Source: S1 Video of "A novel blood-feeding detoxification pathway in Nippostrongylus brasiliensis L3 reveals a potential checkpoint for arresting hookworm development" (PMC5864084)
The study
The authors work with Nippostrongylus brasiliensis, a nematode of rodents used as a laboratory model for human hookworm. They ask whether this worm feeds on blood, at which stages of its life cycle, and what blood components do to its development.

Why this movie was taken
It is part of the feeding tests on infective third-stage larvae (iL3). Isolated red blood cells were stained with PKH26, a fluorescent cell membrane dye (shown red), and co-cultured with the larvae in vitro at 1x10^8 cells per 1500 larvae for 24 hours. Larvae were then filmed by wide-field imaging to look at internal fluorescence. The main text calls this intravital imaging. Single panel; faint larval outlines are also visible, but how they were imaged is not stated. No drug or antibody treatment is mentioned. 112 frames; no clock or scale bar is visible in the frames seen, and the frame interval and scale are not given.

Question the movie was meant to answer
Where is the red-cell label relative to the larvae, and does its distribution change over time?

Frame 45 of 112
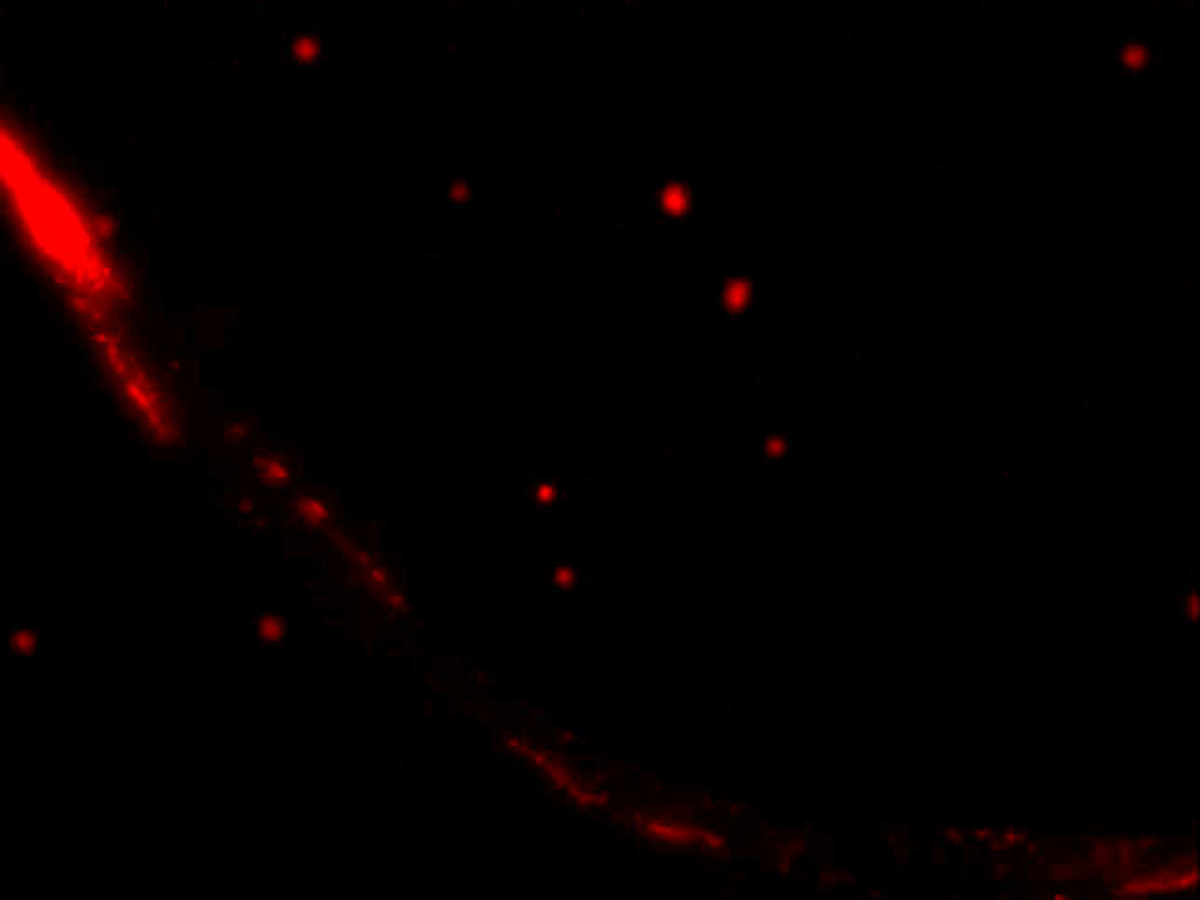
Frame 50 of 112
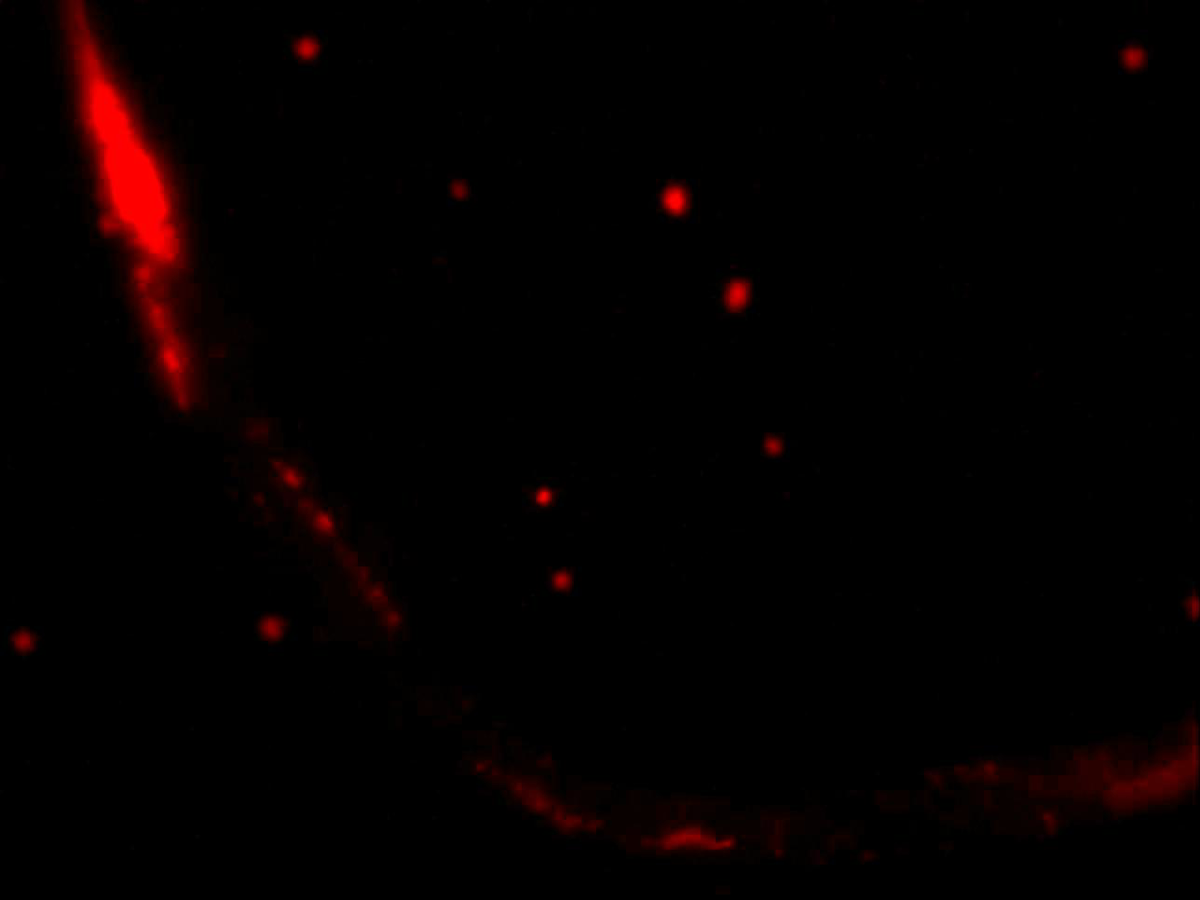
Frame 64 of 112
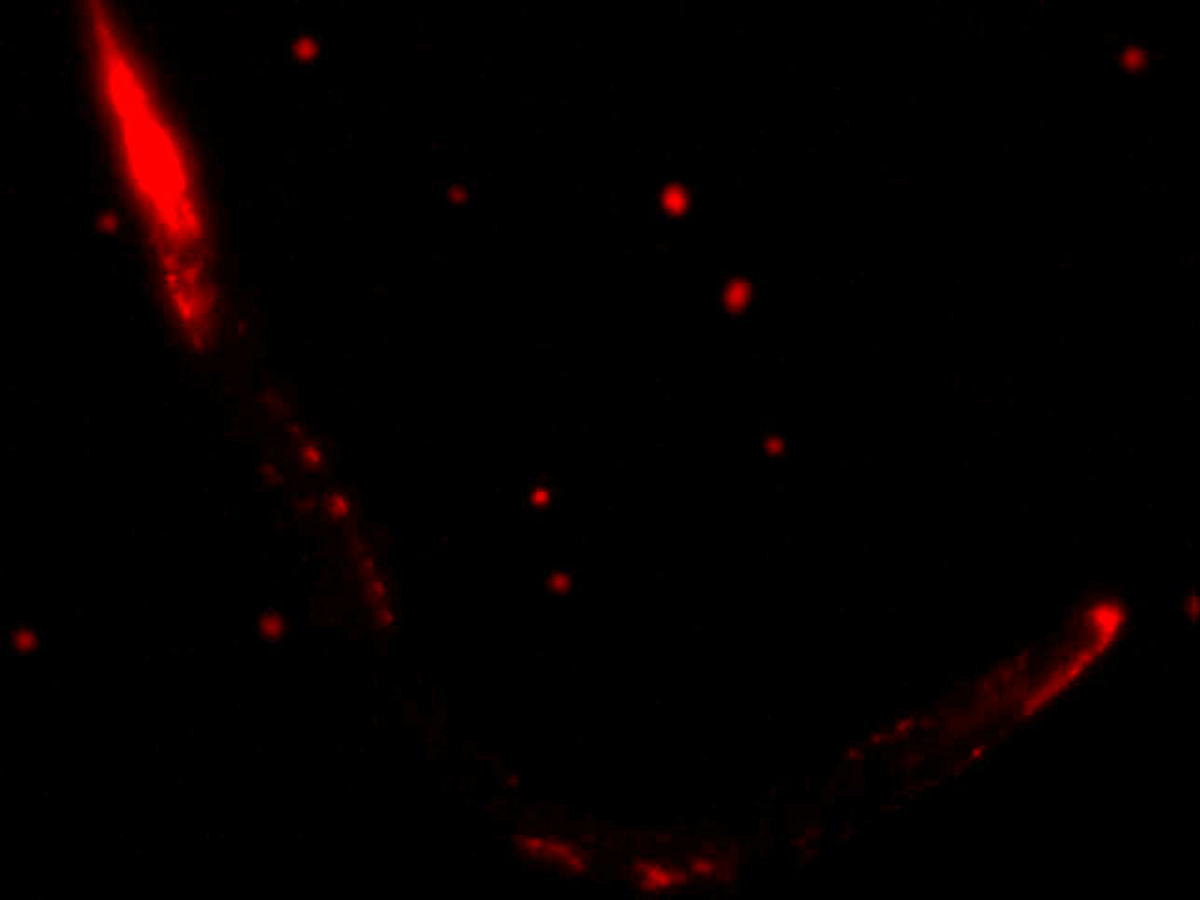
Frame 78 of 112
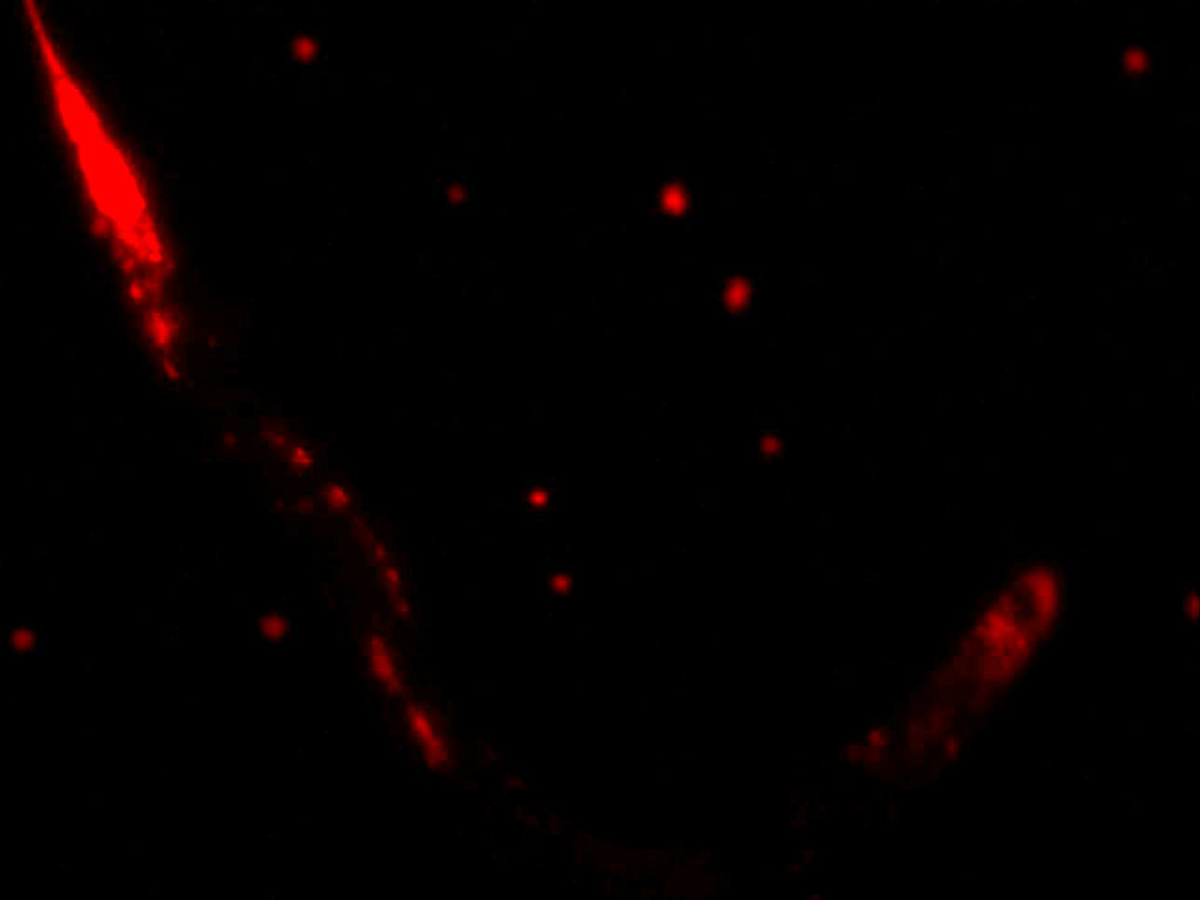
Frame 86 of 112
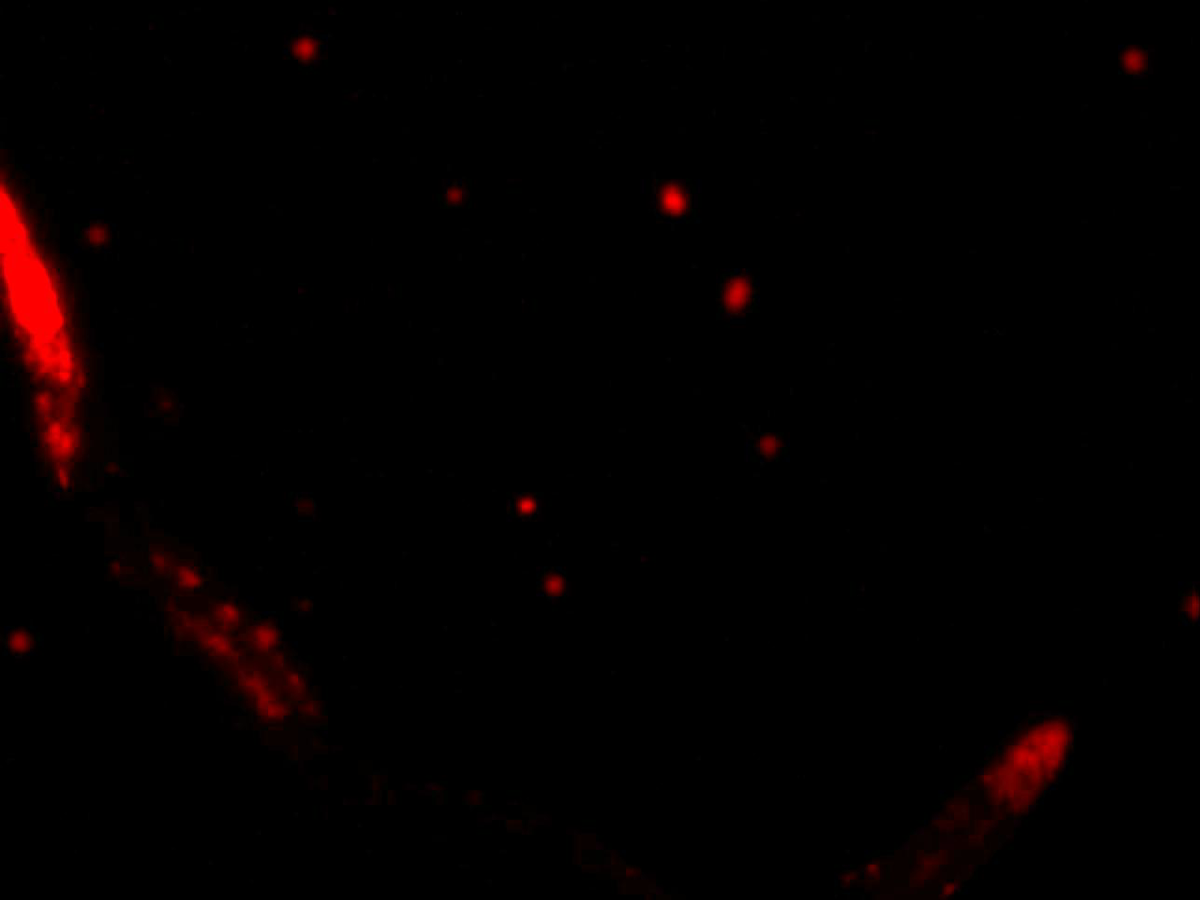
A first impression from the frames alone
Heaviest PKH26 mass at the tapered end in three of three larvae, not two. Seen: the first larva (frames 1-42) and third (87-112) have the brightest mass just before a fine extension. The second larva's mass also narrows to a point away from its blunt tip (frames 51-58, 73-78), so my summary undercounted. The midbody is far darker in each. Established: the nematode gut ends near the tail, and lipophilic dye can move between membranes. Inference: a repeated terminal depot suggests rear-gut accumulation with slow egestion, a tail pocket of a retained sheath, or tail-specific dye uptake. Random sticking of red cells would not favour the same end each time. Three chosen fields may be a biased sample.

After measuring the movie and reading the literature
Red-cell dye masses in hookworm-model larvae tails
In three of three larvae shown after a day with dye-stained red blood cells, most of the dye signal sits in one very bright mass just in front of the tail, but the movie cannot show whether it is swallowed blood in the rear gut or dye held in tail tissue or a shed skin.

The controls that would settle the cause, dye alone, killed larvae, and sheathed against exsheathed larvae, are not in this movie. So what follows separates where the dye is, which is seen, from why it is there, which is untested.

Larvae of the rat nematode Nippostrongylus brasiliensis were kept for a day with red blood cells whose membranes carried PKH26. The movie shows three larvae in three clips chosen by the authors. In 3 of 3, the brightest label is one elongated mass just ahead of the tapered end. It holds a median 62%, 73% and 82% of the red signal in the frame for larvae 1 to 3. Larva 1 falls below half in 4 of 44 frames, as its tail leaves or nears the edge. About half the mass pixels are clipped, so brightness and width are not exact. Larva 2's tail is inferred from its taper, since no outline is visible and its mass is cut by the frame edge in 25 of 42 frames.

Rear-gut content is my leading reading, at about 45%. In one larva, the third, a separate bolus breaks up and its pieces come within 10-27 pixels of the mass, from 150-187 earlier. The one antibody-labelled larva in Fig 3A is also brighter towards its rear gut. Several measurements go against a simple gut lumen. Label in larva 3 nearly fills the body and tapers to the start of an empty thread. Larva 1's tail mass is over twice as wide as its own mid-body boluses. The paper's figures show thin gut lines instead. Blur and clipping may account for some of this.

A retained or partly shed sheath is next, at about 30%. The nearest precedent is Steinernema, where a related dye stained a shed cuticle at the rear of infective juveniles. I lowered this after checking every frame of larva 3: a knob that looked like a sheath rim in a few frames is not a steady feature, and the body wall mostly runs on without a step. Tail-tissue uptake is about 20%, outside sticking about 5%.

The paper reports the gut bolus; the passages and figures I read do not describe the tail mass. What is new is small: its place and count in three selected larvae. Slow egestion is not shown. Total PKH26 brightness per larva should not be read as blood eaten until the mass is identified. The feeding claim also rests on antibody-labelled cells and pigment, so it does not depend on this mass.

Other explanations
1. Dye in a retained or partly shed sheath or loose cuticle over the tail. About 30%, lowered after the check. For: body-shaped fill up to an empty thread, a thread thinner than the short conical tails in Figs 3A and 4C; DiI stained a shed cuticle at the rear of Steinernema infective juveniles. Against: no sheath is identified; the knob at the mass's front edge, which I first took as a possible sheath rim, is clear in only a few frames (88, 95, 96, 103, 112), and in the straightened series of all 26 frames the wall lines mostly run on without a step; a gut bolus reaches the mass.
2. Dye uptake by tail tissue, gland or a damaged tail. About 20%. For: body-wide fill; PKH26 can form non-cell particles (vesicle work). Against: larvae move vigorously; no structure identified.
3. Red cells stuck outside. About 5% as main cause. For: one cell-sized body clings outside larva 3. Against: mostly smooth fill inside the wall lines.
4. Display artefact. Rejected for location: the mass follows the body in three fields. Kept for width and brightness, because of clipping.

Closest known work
PMC8874337 (opened, passages) is nearest: DiI, a related lipophilic dye, on Steinernema hermaphroditum; rear-end staining of infective juveniles was a shed cuticle, and gut took up dye in nearly every other worm observed. It differs in species and in using free dye. What is left as new is only the place and count: tail mass in 3 of 3 N. brasiliensis larvae given PKH26-stained cells, cause unknown.
PMC5864084 (opened): same movie; gut bolus reported, rear brightening visible in Fig 3A, tail mass not described in passages read.
PMC7864396 (opened, passages): DiD-labelled virus in activated N. brasiliensis L3 localised to intestinal epithelium.
PMC3037914 and PMC5731058 (opened, passages): FITC-albumin feeding in Ancylostoma L3 scored as gut fluorescence, no rear-mass score found.
PMC12087298 (opened, passages): PKH26 forms non-cell particles, not nematodes.
PMC9231213 (opened, passages): N. brasiliensis viability screen, no PKH26 localisation found.

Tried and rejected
Saturation or splicing as the source of the pattern: rejected for location, kept as a limit on width and amount. Knob as a sheath rim: downgraded after viewing all 26 larva 3 frames. Mass width as proof of label outside the gut: rejected, about half the pixels are clipped. Geodesic kymograph of larva 1: mask failed where the body crosses itself or leaves the frame, so no transport rate is claimed. The kymograph shift in larva 3 was partly geometric, so gap distances were measured directly. Searches for PKH26-fed nematodes, tail dye and retained sheath found no exact match.

